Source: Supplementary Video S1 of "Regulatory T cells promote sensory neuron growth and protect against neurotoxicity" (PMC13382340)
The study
The authors culture dorsal root ganglion (DRG) sensory neurons from female mice with regulatory T cells (Tregs) and use live and fixed imaging to test how the two cell types affect each other, with and without the chemotherapy drug paclitaxel.

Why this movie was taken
It is the representative time-lapse of neurons with activated Tregs (7 days with IL-2 and anti-CD3/CD28 beads; beads removed before co-culture); no paclitaxel is mentioned. Neurons, from C57BL/6J mice, were grown for 24 h before Tregs were added. Green: NeuO, a live neuron dye. Red: CellMask Deep Red, on Tregs. Both dyes were loaded before imaging. Tregs came from DEREG mice, which carry a Foxp3-driven eGFP fusion. Single panel, lattice light-sheet; stacks were processed as maximum intensity projections. Imaged every 2 h for 24 h; no clock is printed, and the file has about 26 distinct frames, so the time per frame is unsure. Scale bar 100 µm.

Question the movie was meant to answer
How do the neurons and their neurites change over time with activated Tregs present, and where are the Tregs relative to them?

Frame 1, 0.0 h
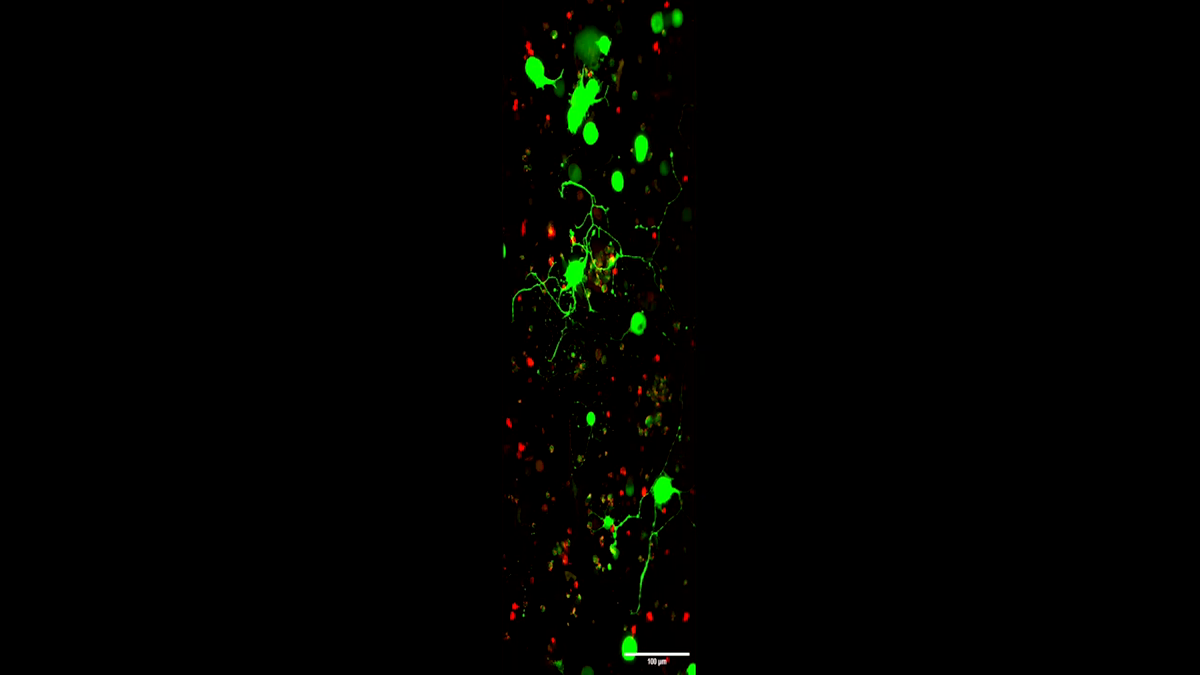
Dissociated DRG neurons lose their axons during preparation and must rebuild them, so this culture probes whether sensory neurons continue to regrow neurites with activated Tregs beside them. In other work, regrowth depends on actin-driven growth cones, microtubule extension and membrane delivery from the soma. Tregs could influence it through secreted factors such as IL-10 or through direct contact, though the movie reports neither.

About a day after plating, the neurons are at very different stages. One NeuO-loaded neuron mid-field has already built a branched arbor. Farther along the strip, a large neuron has a long process and a thick branch that reaches a small neuron, forming a lower pair. A neuron and a clump of somata in the close-up carry only short, forked processes, while several neighbours are smooth and round with no visible neurites. These may be late starters, a different sensory subtype, or damaged cells.

The Tregs, small compact CellMask-labelled cells, are scattered mostly in the open spaces, with some beside the arbor of the mid-field neuron. Small bodies carrying both signals are about as numerous, and a dozen or so already form a patch against the mid-field soma, over a dim CellMask-labelled body; a second patch lies farther along. They could be Tregs whose Foxp3-driven eGFP shares the NeuO channel, or debris or non-neuronal cells that took up both dyes. Because depth is projected, overlap does not prove contact.

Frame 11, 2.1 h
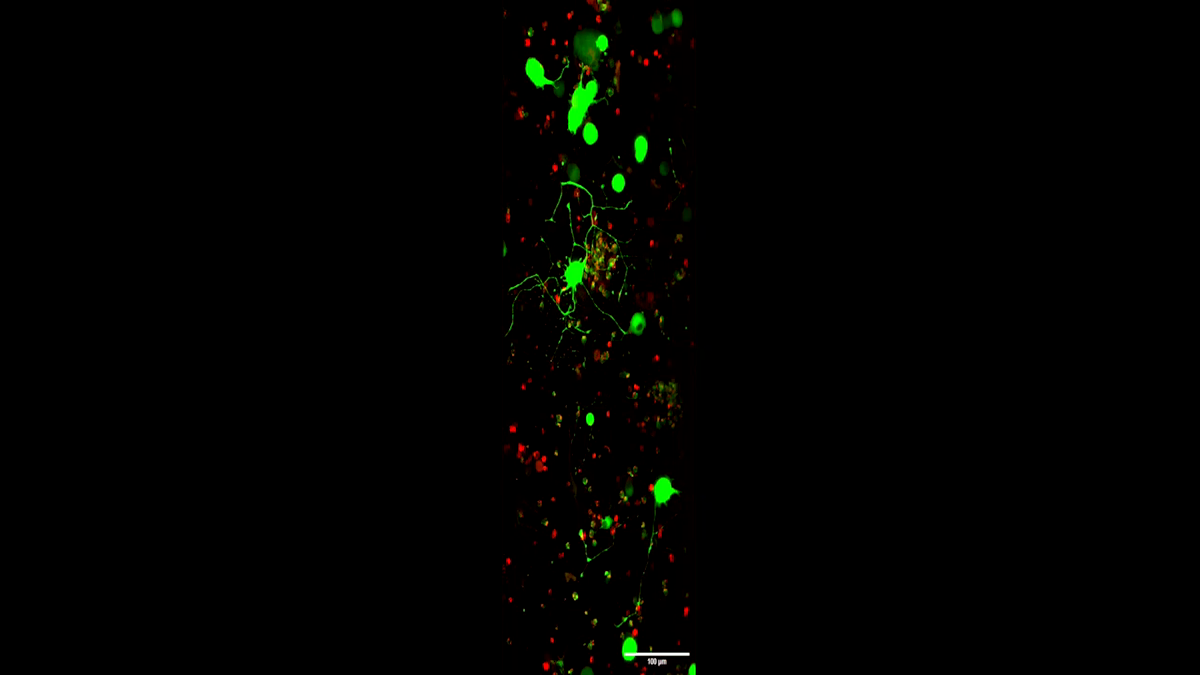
Neurite growth and loss run side by side here, so these neurons are remodelling rather than simply extending. The mid-field neuron keeps its main branches but redistributes them: one thin process now reaches the neighbouring soma below it, an upper branch spreads sideways, and the long beaded process on its far side has mostly disappeared.

In the lower pair, the large neuron loses its link to the small neuron. The small neuron loses most of its processes and rounds up, leaving a thin, beaded, angled neurite with swellings below it. The large neuron's long process thins, yet its forked tip reaches a little farther. Thinning and beading could mean cytoskeletal breakdown, or retraction after weak adhesion.

The dual-signal patch beside the mid-field soma grows in this one step, from about a dozen bodies to nearly twenty, and CellMask-bright Tregs become more numerous in the field, so cells are probably crawling or settling in. More Tregs also ring the lower pair's small neuron, where a few already lay. They could be responding to a stressed neuron, contributing to its change, or passing by; this interval cannot distinguish these.

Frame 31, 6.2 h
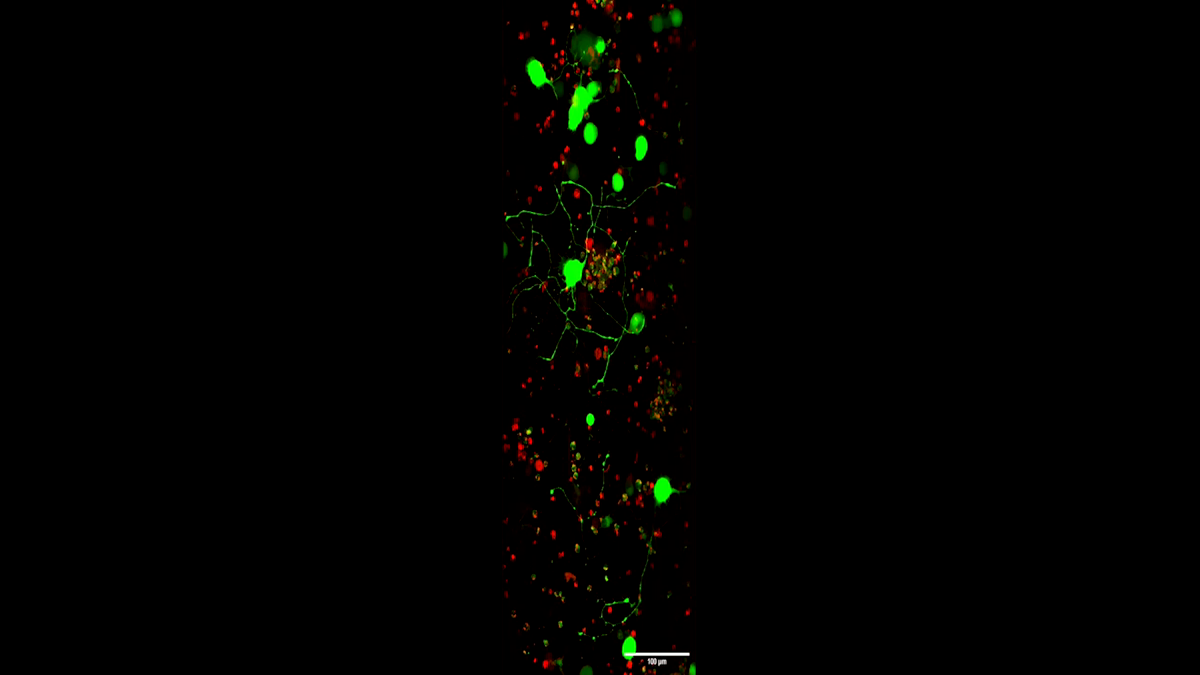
The mid-field neuron now invests in long advances at a few branches. Its two upper branches each advance roughly 70 µm over two successive steps, and lower branches lengthen too, one passing the neighbouring soma instead of stopping there. The arbor's total visible length does not rise, because the branches opposite that soma thin and others drop out, so this is redistribution rather than clear net growth. Tip advance probably reflects actin-driven movement followed by microtubule extension, perhaps fed by material from the losing branches.

The large lower neuron's shaft stays thin and beaded, yet its tip extends and branches into a curled fork, which weakens the breakdown reading. Its small partner, by contrast, loses its angled neurite and more than half its remaining NeuO signal while the large soma dims only slightly, so the small cell is probably leaking or dying. Thin beaded processes with bright tips appear nearby; their parent cell is unclear. A long, thin process also appears beside the upper clump. The smooth, round neurons remain without visible neurites.

CellMask-bright bodies in the field rise by roughly a quarter to a half, from settling, crawling in, or division. One, probably one or more Tregs, appears along the mid-field neuron's proximal branch at successive positions closer to the soma, and others now sit against a smooth round neuron and against the small round soma below the mid-field arbor. Growth thus continues with Tregs close by, but without a Treg-free control, this does not show they promote it.

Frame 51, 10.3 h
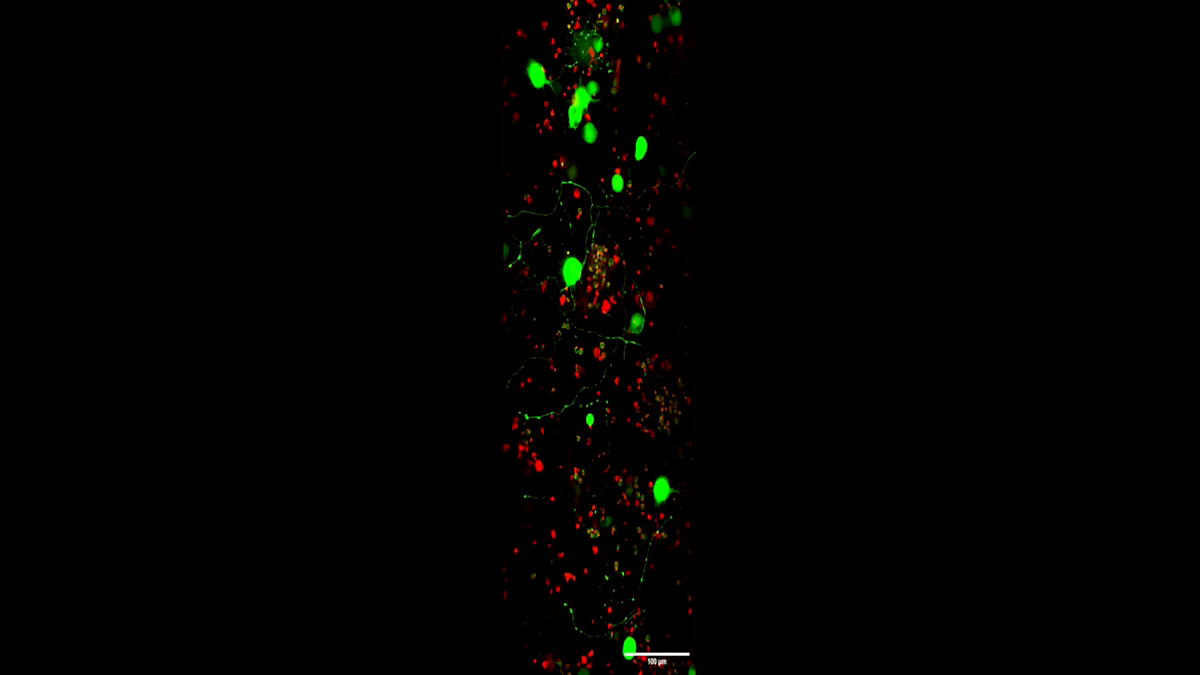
The mid-field neuron keeps extending, now mainly at a few leading tips while the arbor behind them thins. The branch that passed the neighbouring soma advances another 130 µm or so, about 65 µm per imaging step, and grows past the small round soma without stopping. The upper side branch gains about 50 µm in the first step and reaches the field's edge, after which its shaft becomes faint and beaded. Continued tip advance suggests growing neurites drawn thin, but dye dilution or bleaching, or early breakdown, could also dim shafts; saturated somata cannot settle this.

Elsewhere, a free-looking neurite pushes up past the small round soma, then is reduced to a row of beads, probably retracting or fragmenting. The large lower neuron's lower fork lengthens and curls as its upper fork fades, and the long process beside the upper clump disappears.

Dual-signal cells, possibly Tregs, remain clustered beside the mid-field soma; several sit along its upper edge in the first step, and then the cluster spreads downward, where larger CellMask-bright clumps appear. Activated T cells often self-aggregate, so this need not be attraction to the neuron. The bright body on the proximal branch has gone, so that association was temporary, whereas CellMask-bright bodies still sit against the smooth round neuron and the small round soma.

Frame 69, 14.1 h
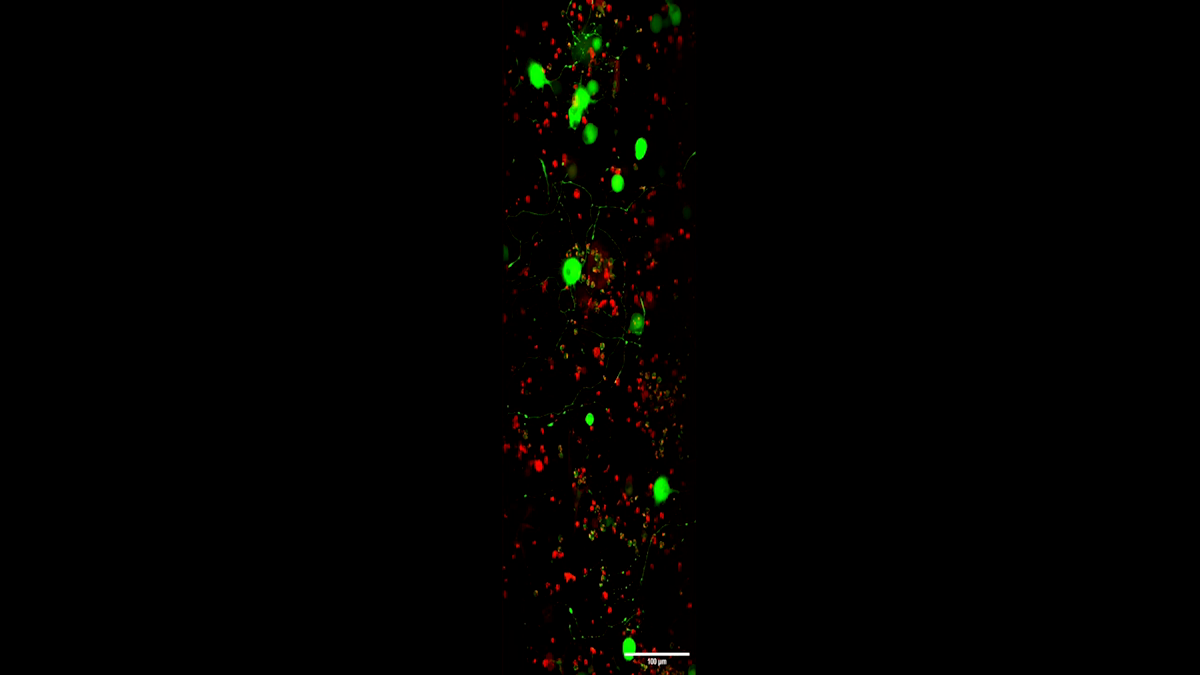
The mid-field neuron shifts toward thinning and beading of its arbor, although some tips still grow. Its upper branches and the sideways end of the lower fork become faint rows of beads, while the fork's downward branch gains about 30 µm and now ends at a CellMask-bright cell, probably a Treg. The soma is less saturated and its nucleus begins to stand out, so NeuO loss probably adds to the dimming, but the uneven beading suggests some real retraction or early breakdown. The large lower neuron's curled neurite also breaks into dots.

Near the upper clump, by contrast, the dim neuron now carries a fuller spray of branched, beaded neurites, so decline is not culture-wide.

The dual-signal cluster beside the mid-field soma loosens and spreads around its upper edge again, exposing the broad, dim CellMask body beneath, and the CellMask-bright clumps below it reshape, consistent with Treg motility. Similar cells had already visited that edge two images earlier, while long tips were still advancing, so their presence there does not by itself stop growth. The new spread and the heavier beading arrive in a single imaging step, so their order cannot be told.

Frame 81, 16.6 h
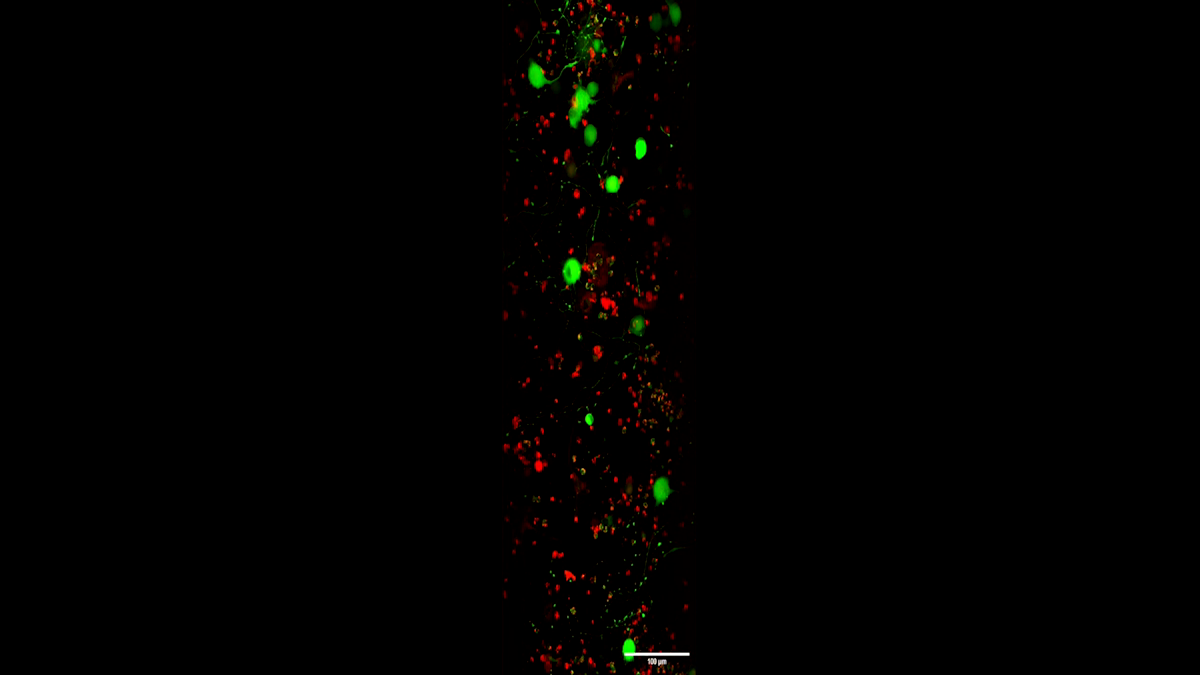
The mid-field neuron's arbor now breaks down faster than it grows. In the first step its long lower neurite fades to separated beads; in the second, most of the lower fork disappears and the upper side branch is cut to a short fragment. Loss across several branches while a bright segment survives argues against NeuO fading alone and fits retraction or axon fragmentation. Its soma persists, so neurite loss here does not yet mean cell death.

Near the upper clump, a neighbouring soma's process becomes a thicker, continuous link to the branching neuron, whose neurites reach farther outward. The large lower neuron briefly shows a bright, knobbed branch, then mostly thin and beaded remnants.

Dual-signal cells leave the mid-field soma's upper edge, and CellMask-bright cells, probably Tregs, then appear against its side. Breakdown was already under way, so their arrival cannot have started it. The dual-signal cells' rim-like signal could be membrane-targeted eGFP or dye uptake. The broad, dim CellMask body beneath them stays put, so it is probably a flat non-neuronal cell.

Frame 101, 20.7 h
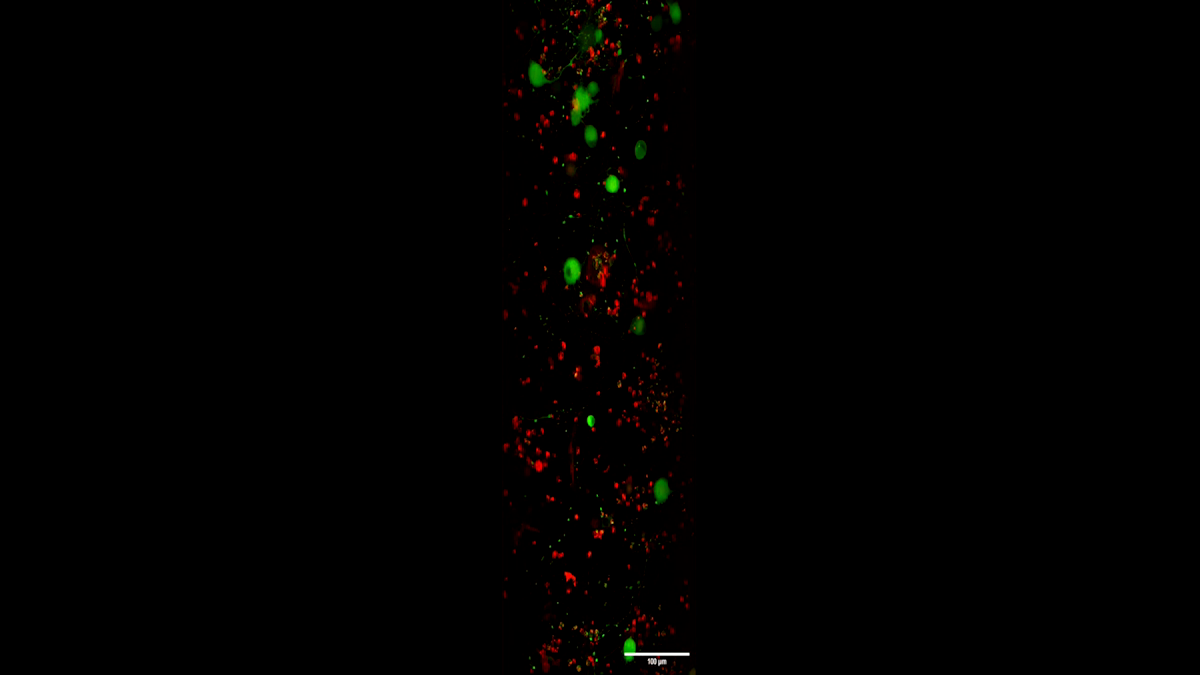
Neurite loss now spreads through most of the culture, while most neuronal somata survive. The mid-field neuron keeps only short stubs and beads, which are mostly gone by the end, and the thin neurites around its dim neighbour break into beads and then largely vanish. Near the upper clump the neurite spray thins to fragments, although the neighbouring soma's link persists as a thinner strand, so its earlier sparing was temporary. Beading before disappearance fits fragmentation or retraction, with NeuO fading exaggerating the loss.

One smooth, round neuron that never grew visible neurites loses more than half of its signal in a single step, while most other somata lose only about a tenth to a quarter. That probably means a leaking membrane and death rather than bleaching. No CellMask-bright cell lies against it before or after, whereas the smooth neuron beside it keeps its signal with Tregs at its edge, which argues against killing by Treg contact. A short beaded process also appears beside the small round soma, near the track of the mid-field neuron's lost long neurite; it may be a remnant or a brief regrowth.

The Tregs beside the mid-field soma move off onto the broad non-neuronal body, and the clumps below break into smaller groups. Neurite loss continues after they leave, so sustained contact is not needed there; secreted factors, culture stress or phototoxicity remain possible. In other work, focused 473 nm light alone made neuroblastoma neurites retract (PMC6890775).

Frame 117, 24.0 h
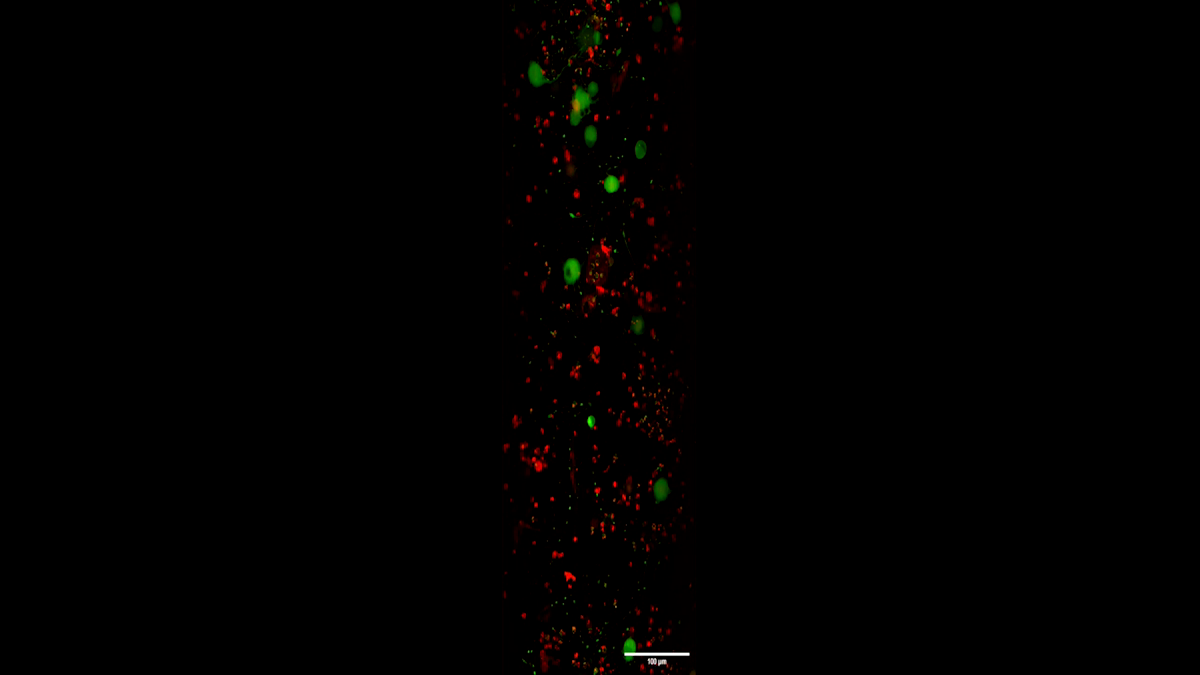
The culture ends with most neuronal somata still present but almost none of the neurite network they built, and the little further change comes in a single step. The strand linking the two neurons near the upper clump thins to a faint, broken trace, and the beaded process beside the small round soma breaks into dots, so its late appearance was not lasting regrowth. That soma also looks slightly shrunken, perhaps from stress. General NeuO dimming exaggerates these losses, but the fragmentation suggests neurites failed before cell bodies.

Many Tregs remain mobile. The CellMask-bright cells on the broad non-neuronal body separate to its two ends, leaving ring-like dual-signal cells scattered over it, and a cluster beside the faint remnant of the lower pair's small neuron disperses. Others stay: a CellMask-bright body still sits against the small round soma, as it has since about 6 h, without obvious loss of that soma. Small dual-signal bodies overlap the mid-field neuron's dim neighbour, though projection cannot prove contact.

Overall, activated Tregs accompany early outgrowth and later loss without staying on any neurite, although some remain beside somata; without Treg-free cultures, neither growth nor loss can be assigned to them.

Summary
Dissociated DRG neurons must rebuild their axons, balancing tip advance against retraction while activated Tregs move among them. At 0 h the neurons differed widely: the mid-field neuron had a branched arbor, while several smooth, round neurons had no visible neurites. From 0 to about 10 h that arbor remodelled: leading tips advanced, at up to about 65 µm per imaging step, as other branches thinned or vanished, so its total visible length did not rise. By 14.1 h beading dominated this arbor, while neurites near the upper clump were still elaborating, reaching their fullest at about 16.6 h. Those neurites then fragmented too, and by 24.0 h almost no network remained. Most somata persisted, but the lower pair's small neuron faded from the first hours and one smooth, round neuron lost over half its NeuO in one late step, both probably dying. NeuO fading exaggerates the loss, but uneven beading and missing segments suggest real retraction or fragmentation. CellMask-bright bodies in view increased about 1.5- to 2-fold by about 12 to 14 h, through arrival, settling or division. The movie holds only 12 images, which fits the stated 2 h interval, so events are timed to within about 2 h.

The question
The movie answers this partly. Neurites with activated Tregs present first remodel and advance at their tips (0 to 10 h, continuing at some tips to about 14 h), then bead and largely disappear (14.1 to 24.0 h), with neurons out of step. Tregs lie throughout the culture, singly and in clumps, in open spaces and near somata and neurites. A dual-signal cluster lies beside the mid-field soma from the first image, enlarges by about 2 h, later loosens and leaves some cells at the end; a second such patch also persists. Associations with neurites are brief, but CellMask-bright bodies sit against the small round soma and beside a smooth round neuron from about 6 h to the end. Proximity tracks neither growth nor loss consistently. Projection prevents proof of contact, Foxp3-driven eGFP may share the NeuO channel, and no Treg-free control is shown, so neither growth nor loss can be attributed to Tregs.

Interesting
1. Neurites fail while most somata persist. This suggests a compartmental axon programme, possibly SARM1-dependent, which in injured mouse DRG axons drains NAD+ before fragmentation (PMC5063586), or phototoxicity. Confidence is moderate for the pattern, low for the mechanism. Test with Sarm1-null neurons, a viability dye, unimaged fields and Treg-free cultures, with βIII-tubulin staining at the end.

2. Neurons grow and decline asynchronously: the upper neurites peak at about 16.6 h, as the mid-field arbor collapses. Subtype, health or local surroundings could set this timing. Confidence is moderate, from few neurons. Test by tracking many neurons, then staining for NF200, CGRP and ATF3.

3. Dual-signal cells gather over a broad, dim CellMask body beside the mid-field soma, from 0 h to 24.0 h. It may be a satellite glial cell, fibroblast or macrophage that retains Tregs, with dye transferred to it, or the bodies may be debris it has captured. Confidence is low, since overlap may be projection. Test using the original z-stacks, far-red-labelled Tregs without eGFP, and staining for FABP7, IBA1 and Foxp3.

